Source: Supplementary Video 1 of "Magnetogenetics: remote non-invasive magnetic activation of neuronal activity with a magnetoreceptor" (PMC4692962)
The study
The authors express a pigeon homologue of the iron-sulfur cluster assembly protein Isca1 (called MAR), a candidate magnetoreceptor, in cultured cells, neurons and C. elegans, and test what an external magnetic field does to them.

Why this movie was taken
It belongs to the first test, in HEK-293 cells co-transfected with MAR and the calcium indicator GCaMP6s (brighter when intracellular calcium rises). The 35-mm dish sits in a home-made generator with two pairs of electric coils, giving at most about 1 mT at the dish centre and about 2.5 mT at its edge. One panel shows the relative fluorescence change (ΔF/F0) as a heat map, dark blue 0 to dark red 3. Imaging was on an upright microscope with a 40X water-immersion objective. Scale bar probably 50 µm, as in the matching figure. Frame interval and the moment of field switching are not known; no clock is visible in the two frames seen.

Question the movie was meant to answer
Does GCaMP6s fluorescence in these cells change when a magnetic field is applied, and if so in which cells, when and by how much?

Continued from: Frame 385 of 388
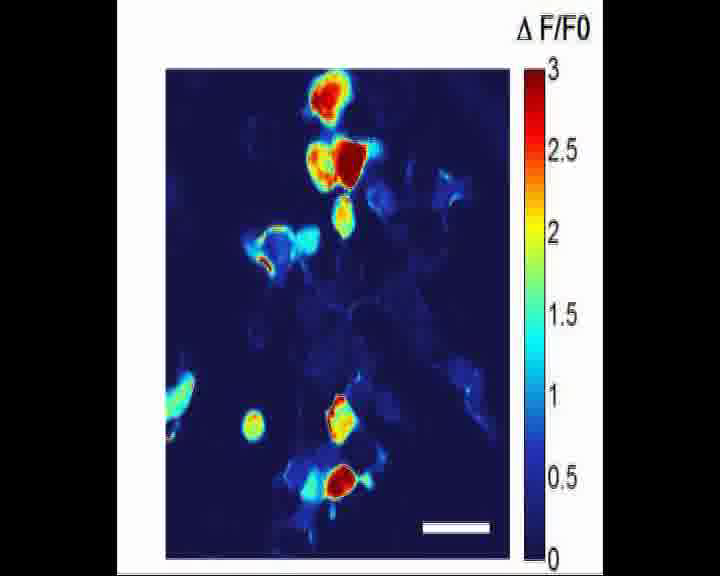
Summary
HEK-293 cells keep cytosolic calcium low by pumping it out or into stores; GCaMP6s brightens when entry or release outruns the pumps. Through frame 61 the cells were nearly quiet, though one had probably begun a weak rise, to about 0.1. The "Field ON" label appeared at frame 62. At least three spread cells then left baseline slowly within about 10-25 frames. Beside the first cell, a compact body jumped from near baseline to about 2.5 between frames 91 and 95 and fell to about 0.3 by 163, then climbed slowly again to about 1. The larger cell instead climbed steadily, its centre reaching the top of the scale by about 213. Other cells followed with slow, staggered, sustained rises, and by frame 263 several stood at about 1-2 while much of the field stayed dim.

The label was last seen at frame 300, yet most responders kept climbing: the one near the lower margin went from about 1.45 to 2.8 by 382. The distant oval cell stopped climbing close to the loss of the label, and it and the round cell then slowly dipped. Most responders were still raised at frame 385. The source of the calcium was not shown.

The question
The movie answers this partly. GCaMP6s rises during the marked field period in a minority of visible cell bodies: barely above zero at frame 61, several cells at about 0.8 to 3 by 263. Latencies to a rise of 0.1 range from roughly 25-35 frames to over 100, and clipping at 3 hides the largest responses.

The field is not shown to be the cause. One responder began before the label, no cells step together at onset, and most rises continue after the label disappears (frames 301-385). A lasting field-triggered change, spontaneous activity, light stress or coil warming could all fit. There is one field episode, no MAR-free or field-free control, and no view of which cells express MAR. In other work with coils of the same design, HEK-293 cells carrying MAR did not respond to the field, and a few cells without MAR, with or without a field, showed sporadic rises (PMC5352684). Another group reports that about 1 mT raises calcium in HEK-293 cells over 15 minutes or more (PMC9069166), so MAR-free cells would be the essential control.

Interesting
1. Calcium rises are clustered: the large responder is bordered by cells that rise later, and late responders near the lower margin also adjoin one another. Gap junctions or released ATP could recruit neighbours, or transfected sister cells may simply sit together. Confidence in the clustering is moderate, in signalling low. Apyrase, purinergic blockers or gap-junction blockers would test it.

2. The compact body loses most of its signal within about 40 frames and only later rises slowly, while its neighbour sustains one rise throughout. It may have stronger pumps or finite stores, or be a bleb that left focus. The contrast is clear; the cause is uncertain. Calcium-free medium, thapsigargin and z-stacks would separate these.

3. One cell's crescent reaches about 1 by frame 163 and then fluctuates, and its rim reaches about 0.9, while its interior climbs only slowly, from about 0.3 at frame 163 to 0.7; its adjoining neighbour brightens to about 1.4 by frame 385. Swelling or contraction could shift the rim over low-F0 margins on top of a modest calcium rise; submembrane calcium is less likely. Confidence in edge movement is moderate. A calcium-insensitive volume dye or membrane marker, imaged alongside GCaMP6s, would test it.

